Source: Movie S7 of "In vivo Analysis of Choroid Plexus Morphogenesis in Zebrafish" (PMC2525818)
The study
The authors use living zebrafish embryos of the enhancer-trap line SqET33-E20 (Gateways) to film how the choroid plexus of the fourth ventricle, the tissue that produces cerebrospinal fluid, forms in the hindbrain roof. They compare normal embryos with mutants in Notch signalling (mib) and Hedgehog signalling (smu).

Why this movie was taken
It is the earlier of two recordings of the smu mutant, in which Hedgehog signalling is blocked, carrying the Gateways GFP reporter. GFP (bright in this greyscale movie) labels cells of the forming choroid plexus and its precursor sheet, the tela choroidea, in the roof of the fourth ventricle; the line also expresses GFP at some other sites. Single panel, dorsal view, anterior towards the bottom right (orientation as given for the related figure). Each frame is a 3D reconstruction of a confocal z-stack, 15 min apart, at 28°C, in one session labelled 29–44 hpf (hours post fertilization); the printed clock runs from 0 to 900 min. Any coloured arrows are the authors' annotations. No scale bar is visible in the first or last frame.

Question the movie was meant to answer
Without Hedgehog signalling, where and when do GFP-positive cells appear in the hindbrain roof, and how do they behave over time?

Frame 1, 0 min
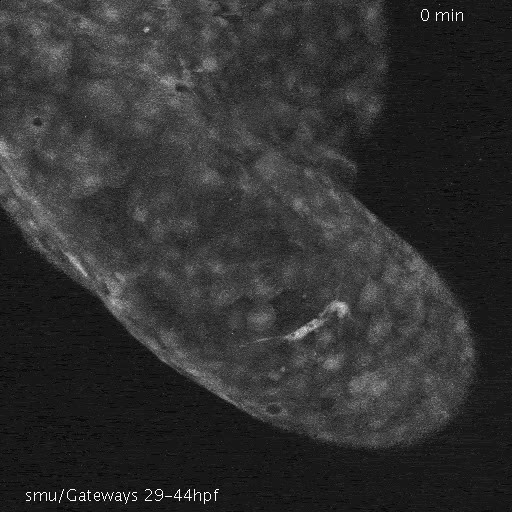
The hindbrain roof is building the tissue that will secrete cerebrospinal fluid. In normal embryos, a thin epithelial sheet, the tela choroidea, spans the fourth ventricle, takes in cells from the rhombic lips along its edges, and then coalesces towards the midline into the compact choroid plexus. In smu mutants, Smoothened, the membrane protein that relays Hedgehog signals, does not function. The film therefore asks which steps need that pathway: switching on the Gateways programme, recruiting cells, or keeping the sheet alive and gathering it together.

At 0 min, about 29 hpf, no GFP-positive sheet or plexus is evident over the hindbrain. At this age roof cells are only just detectable in the normal embryo too, so their absence is not yet a defect. The dim, patchy glow through the head is probably autofluorescence or low-level background, and the brighter flank is at least partly skin seen edge-on.

One strongly labelled structure stands out over the hindbrain, lying obliquely across the body axis. It has a hooked end, a thicker middle with small dark inclusions, and a fine process tapering towards one side. It may be one elongated cell or a few joined cells. An early roof cell stretched over the ventricle is possible, but Gateways GFP also labels migratory microglia (PMC5770639), which would better explain so bright and elongated a profile. Its later behaviour, and whether labelled neighbours appear, should help decide.

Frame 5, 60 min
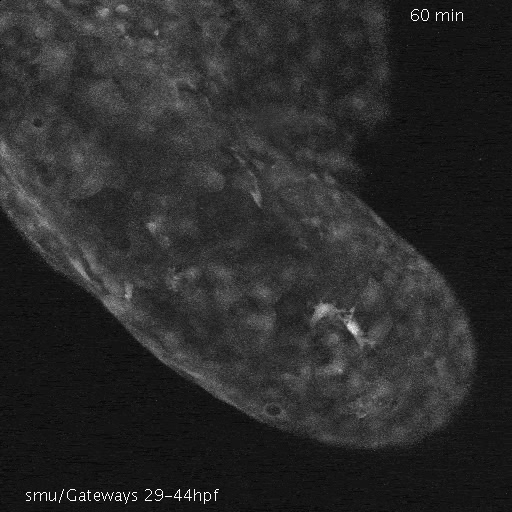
The strongly labelled anterior structure is behaving as motile cells, which weakens the idea that it is a roof cell held taut over the ventricle or a neuron with a stable axon. Over the first 30 min the long body draws in and compacts at its hooked end while the lateral process shortens. By 45 min there are two bright bodies joined by an arch, and by 60 min one has lengthened anteriorly and put out fine branched processes. Actomyosin contraction followed by actin-driven protrusion would probably explain such fast remodelling. The rounding and separation could be a division, but two overlapping cells moving apart fit equally well at 15 min sampling. Macrophages that will become microglia are the likeliest identity, since the line labels them; a mesenchymal cell remains possible.

Farther back, a slender tapered profile has become clear beside the hindbrain since 30 min. Between it and the opposite flank, a first faint rounded cell body emerges at 45-60 min, a candidate early roof cell switching on the reporter. A few small bright profiles also lie far back, beyond the hindbrain. None of these joins another, so at about 30 hpf the mutant still shows no recognisable tela choroidea.

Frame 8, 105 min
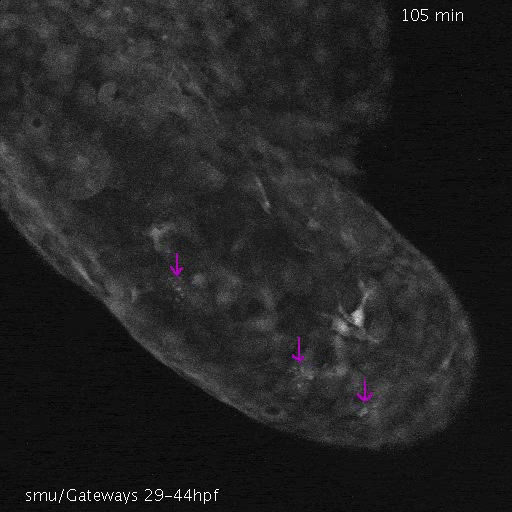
Labelled cells are probably already dying: from 75 min the authors mark three separate sites spread along one side of the head, with the same sign they use for apoptosis in the later recording of this mutant. At the middle site a compact profile present since about 15 min stretches into a short bright streak at 90 min and is scattered specks by 105 min. The other two hold clusters of small puncta rather than a filled cell body. That pattern favours fragmentation over cells just switching on the Gateways reporter, although the signal is close to background and no death marker is present.

Other cells are meanwhile switching the reporter on. The rounded cell at the caudal end grows into a clear crescent, and by 105 min a few faint rounded bodies stand between it and the middle site. They are too few and too scattered to be a sheet; in the normal embryo of this age dozens of roof cells are already visible.

The strongly labelled anterior pair keeps crawling. The posterior cell stretches out a process by 90 min, then pulls it in as its body moves up beside its neighbour, which extends a long branch laterally. Such repeated extension and retraction fits microglia-like cells rather than an anchored epithelium.

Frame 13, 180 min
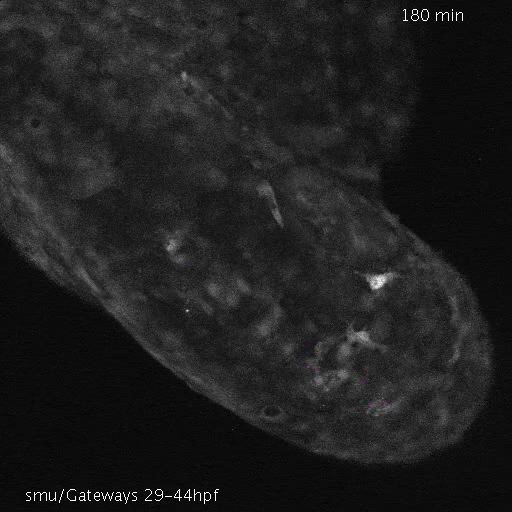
The two strongly labelled anterior cells part company and now behave independently. One stretches laterally, away from the side with the marked sites, and by 135 min its trailing tip has left its neighbour. It then shortens, pulls its rear in, spreads short arms by 165 min and is compact and triangular by 180 min. That is an extend, release and retract cycle, probably driven by actin protrusion at the front and myosin contraction behind. Small dark inclusions in its body could be vacuoles, which would suit a macrophage or young microglial cell. Its partner changes shape but stays largely in place.

The marked cells continue to look like cells falling apart. At the posterior site a string of puncta at 120 min disperses and is reduced to a single speck by 165-180 min, which fits apoptotic fragmentation and clearance. The other two also show distinct puncta at 120 min; the granular texture left there afterwards is partly a residue of the removed arrows, so it does not show that those cells survive.

Next to the middle site, rounded bodies form a weak, broken arc reaching toward the stationary cell, and a small group of faint rounded cells persists farther back beside the crescent-shaped one. These look like the first surviving roof-cell candidates, but no coherent sheet has assembled by about 32 hpf.

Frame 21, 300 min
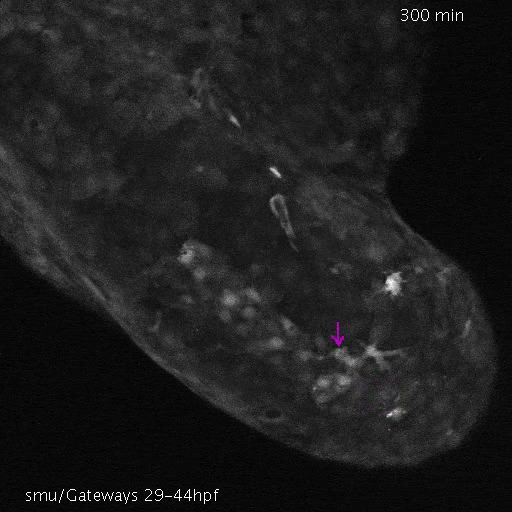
A band of rounded cells is accumulating GFP along the hindbrain, probably as the Gateways reporter switches on in the roof without any need for Smoothened. Faint bodies already present at 180 min sharpen, from about 225 min, into a broken row of separate cells by 300 min, brightening where they lie with no visible migration in from the sides. A field in this place is the choroid plexus in the 48 hpf recording of the same mutant, so these are most likely tela choroidea cells; the band's offset towards one flank probably reflects a rolled embryo. At about 34 hpf the normal roof already holds roughly three times as many labelled cells, spread as a broad sheet.

Death continues beside this build-up. Fine puncta appear at the middle site at 225-255 min and are gone by 270 min, while the rounded neighbours survive and brighten. The anterior site breaks into specks at 225-270 min. From 285 min a compact bright cell sits on the remains with an intense punctum against it, either a survivor or a phagocyte that has come to the debris.

The stationary anterior cell becomes star-shaped, and a newly marked profile lies against one arm; contact or overlap is possible. Its former partner now mainly remodels short protrusions, with little displacement.

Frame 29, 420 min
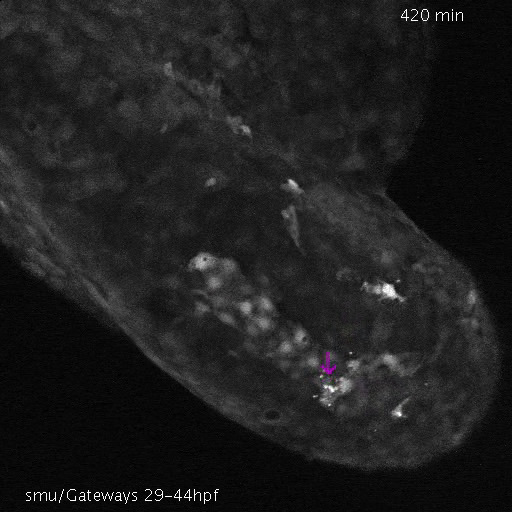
Two processes now run side by side: some labelled cells at the anterior end of the band are breaking up, while the rest of the band keeps accumulating GFP. The newly marked cell beside the star-shaped one loses its outline by 315 min and leaves specks at 330-345 min. The authors then mark the adjacent rounded cluster, still fairly cohesive at 375 min, which becomes a spray of intense puncta by 405 min, with at least one rounded body remaining. Apoptosis is the likeliest explanation, so losing Smoothened may compromise the survival of roof cells rather than their initial labelling. A small bright body over the ventricle at 330-360 min, gone by 375 min, may be a shed fragment.

At the earlier anterior site, the compact cell sends a curved process out at 345-360 min and keeps an intense punctum against its side, which by 420 min is no longer separate from it. It is probably a phagocyte taking up debris.

Farther back, cell bodies brighten and become more distinct without spreading, so at about 36 hpf the mutant has a sparse, narrow band where the normal roof carries a broad sheet. An isolated compact cell well behind it also brightens steadily, with a fainter one beyond.

The separate motile cell sends a long process toward the star-shaped cell at 375-405 min, then withdraws it. The star-shaped cell loses its distinct arms by 420 min as its anterior side flattens into a broad, thin veil.

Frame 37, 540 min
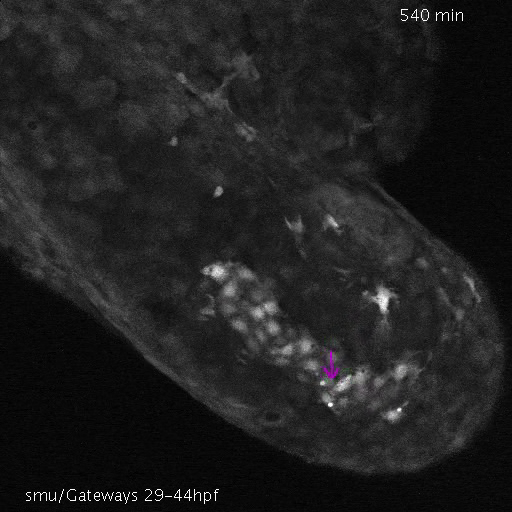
Dying material at the marked site is consolidating and clearing, while GFP-positive cells around it survive and brighten. The spray of fine puncta at 420-435 min gives way by 465 min to a few smooth, intense bodies, which persist through 495 min and dwindle to about two by 540 min. That sequence favours apoptotic bodies being degraded or engulfed, although no motile cell is seen reaching them. At the neighbouring anterior site, by contrast, the compact cell now holds intense bodies inside its outline, as expected of a phagocyte that has swallowed debris.

The loss is local: an elongated cell now lies beside the remnants, and more rounded cells become visible anterior to them, so the labelled roof field gains a bend at its anterior end. The flattened, formerly star-shaped cell stays beside it as a bright body with a thin veil, which would suit a spreading roof cell. Nearly thirty cells can be counted along the band, against about twenty at 420 min. By about 38 hpf the band has also become some 15-20% shorter along the body axis than at 300 min, but the surrounding hindbrain shortens too, and the band does not widen into a sheet.

The separate motile cell spreads arms and extends another long process toward the formerly star-shaped cell from 465 min, shortening it by 540 min. On the opposite side, a second bright cell advances beside the slender tapered one. Well behind the band, the two isolated compact cells keep brightening in place, and a branched profile is clear along the border of head and yolk.

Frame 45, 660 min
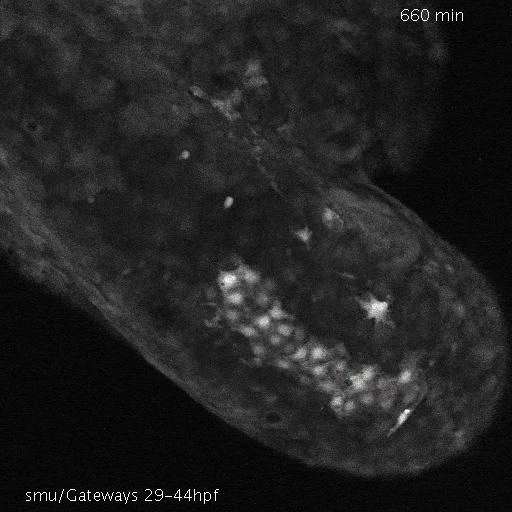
The marked site finishes clearing its debris, and surviving roof cells now make the GFP-positive band almost continuous across it. The last two intense bodies are still present at 555 min and gone by 585 min, consistent with degradation or engulfment, though dispersal or movement out of the volume is possible. Rounded cells around the site then brighten and sharpen, so the gap probably closes through reporter accumulation and local rearrangement rather than migration from afar. Loss of Smoothened has therefore not caused wholesale death here by about 40 hpf.

The band is now a closely packed field several cells wide, with about thirty countable cells. Its length is nearly steady through this interval, and it neither spreads nor narrows. In the normal embryo of this age the roof holds a broad sheet of well over a hundred labelled cells, so the mutant has made the tissue but far less of it.

At the band's anterior edge, the compact cell carrying bright inclusions becomes spindle-shaped from 585 min, so the probable phagocyte is alive and changing shape. The separate motile cell throws a process toward the midline at 555-585 min, then retracts it into short radial arms. Across from the band, the slender tapered cell shortens and its neighbour rounds up around a darker centre, possibly a vacuole.

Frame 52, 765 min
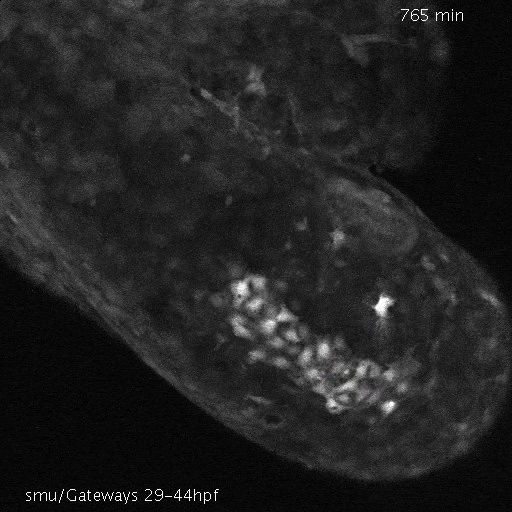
The band of roof cells stays together and keeps gaining GFP, but much of its apparent change here comes from depth. Between 690 and 705 min the isolated compact cell well behind it vanishes, and its fainter companion goes by 720 min; both begin to return only at 765 min, so the volume is sampling a different level of the tissue. The rounded bodies look more angular from 705 min, with dark gaps between them, and near the anterior end elongated cells curve around a darker centre. This may therefore be another level of the same epithelium, perhaps nearer the cells' junctions, rather than a true reshaping. By about 42 hpf the field is still narrow and has not widened into a sheet.

One small intense punctum within the anterior part of the band from 735 min could be fresh apoptotic debris or a vesicle, but the surrounding cells persist.

The spindle-shaped cell at the anterior edge shortens into a compact body, with its bright inclusion still present. The separate motile cell also compacts, with a faint fan toward the band that may be a thin protrusion. Across from the band, the vacuolated cell extends a thin process at 690 min and short arms at 720 min, then withdraws them, while the tapered cell fades, consistent with leaving the sampled depth.

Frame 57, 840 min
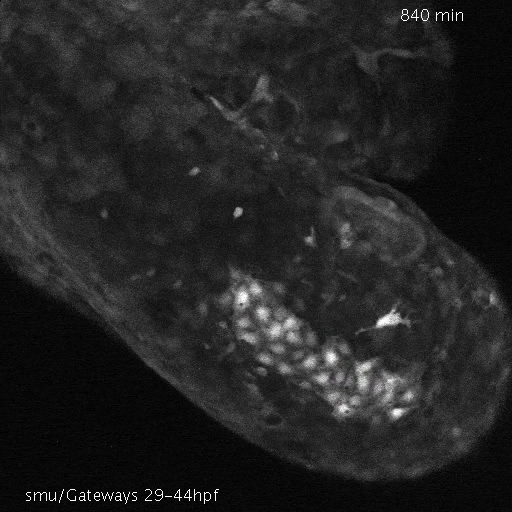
By about 43 hpf the view has returned to its earlier depth, and the roof field holds together as a bright, compact band. The isolated compact cells behind it reappear at 780 min where they had been, and reach their former brightness by 810-840 min, so they have been neither newly switched on nor recruited. They lie in the caudal hindbrain away from the band; similar cells in the later recording of this mutant carry a fine axon-like process, so they are more likely neurons than scattered roof cells.

The band's cells look rounder and more evenly packed again, and the anterior curve of elongated cells is lost by about 795 min, so the earlier reshaping was mostly a depth effect. Cells continue to be added to view, with more than thirty now countable. The punctum within the band fades after 810 min. Another appears at the anterior edge at 780 min, beside the compact cell with inclusions, lies farther off at 795-810 min, then disappears; it may be a shed fragment or a vesicle released by that cell.

The separate motile cell polarises: it loses its fan, branches anteriorly from 795 min, then by 840 min extends a thin opposite process into previously unoccupied space.

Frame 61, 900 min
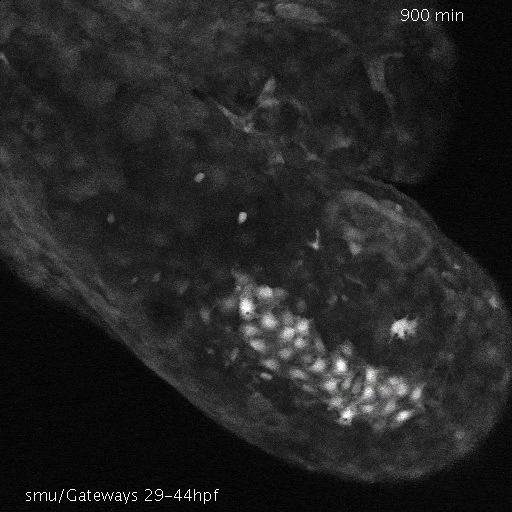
The system ends the film at about 44 hpf with a living, GFP-positive roof field that is small and narrow: a band several cells wide with about 35 countable cells, rather than a broad sheet or a compact plexus. Since 300 min its cells have roughly doubled in number and brightened, while the band has become about a quarter shorter along the body axis. The neighbouring hindbrain shortens by nearly as much and the band does not narrow, so this is probably mostly tissue shortening or a change in head posture, not midline coalescence. Coalescence would not be expected yet, because in the normal embryo it comes after about 48 hpf. In this interval its cells make only small shape and brightness changes, and those at the anterior end separate into distinct rounded bodies by 885-900 min. Reporter activation therefore does not need Smoothened; what suffers is probably how many roof cells are recruited and survive.

The isolated compact cells behind the band keep their spacing and do not join it.

The motile cell abandons its probe: the thin process persists to 855 min, shortens by 870 min and is gone by 885 min, leaving a compact cell with short spikes. Such exploration without displacement fits a patrolling microglial cell. In the bulge beyond the head, probably yolk, a faint branched cell swaps its lateral arm for one along the bulge.

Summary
The roof of the fourth ventricle normally forms a broad, thin tela choroidea, whose cells gather at the midline into a choroid plexus after about 48 hpf. In this smu mutant (0 to 900 min, 29–44 hpf) the roof field forms late, sparse and narrow. Bright motile cells, probably microglia, dominate early; a pair has separated by 135 min. Faint rounded roof cells appear from 45–120 min, form a broken band by 300 min and a continuous one several cells wide by 660 min, rising from about 20 countable cells at 300 min to about 35 at 900 min. Labelled cells fragment repeatedly: at three sites from 75 min, at the middle and anterior sites at 225–270 min, beside the star-shaped cell at 315–345 min, and most clearly at 390–420 min, where the debris is gone by 585 min. Survivors brighten across that gap. The band shortens by about a quarter between 300 and 900 min, but the hindbrain around it shortens nearly as much. Two isolated compact cells behind it, visible from 300–420 min, never join it. Their loss at 705–765 min, like the band's apparent reshaping, is a depth shift.

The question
The movie answers it largely. GFP-positive cells appear along the hindbrain roof as one narrow band: faint from 45–120 min, distinct by 300 min and dense by 660–900 min. A field in this place becomes the choroid plexus in the 48–70 hpf recording of the mutant, so it is most likely roof tissue, and its offset probably reflects a rolled embryo. Reporter expression does not require Smoothened. Compared with the normal recordings, labelled cells come on later and number roughly a third as many at 285–390 min. They brighten mainly where they lie, and some die. Midline coalescence cannot be judged, because normally it follows this film. One embryo per genotype, with no matched imaging depth, leaves the size of the defect uncertain.

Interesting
First, roof cells fragment at several sites over hours while neighbours survive (75–585 min), the sign the authors mark again in the later mutant recording. Blocking Hedgehog may expose a vulnerable subset, or part of this may be ordinary death. I am fairly confident of apoptosis, less so of its cause. Live annexin V or a caspase reporter in siblings and mutants, with and without caspase inhibition, would test whether saved cells restore the sheet.

Second, a compact cell at the anterior site seems to clear debris: a punctum beside it at 315–405 min is no longer separate by 420 min, the cell holds bright inclusions by 480 min, and it turns spindle-shaped at 585 min. Gateways labels microglia (PMC5770639), so this is plausible engulfment, with moderate confidence. Crossing to an mpeg1 reporter, imaged every 1–2 min, would show it directly.

Third, the bright motile cell repeatedly extends and retracts long processes (375–405, 465–540, 555–585 and 840–885 min) with little net displacement. It looks like surveying, but no contact with debris was seen. The same mpeg1 cross would settle its identity, and counting probes near dying cells would show whether they are targeted.

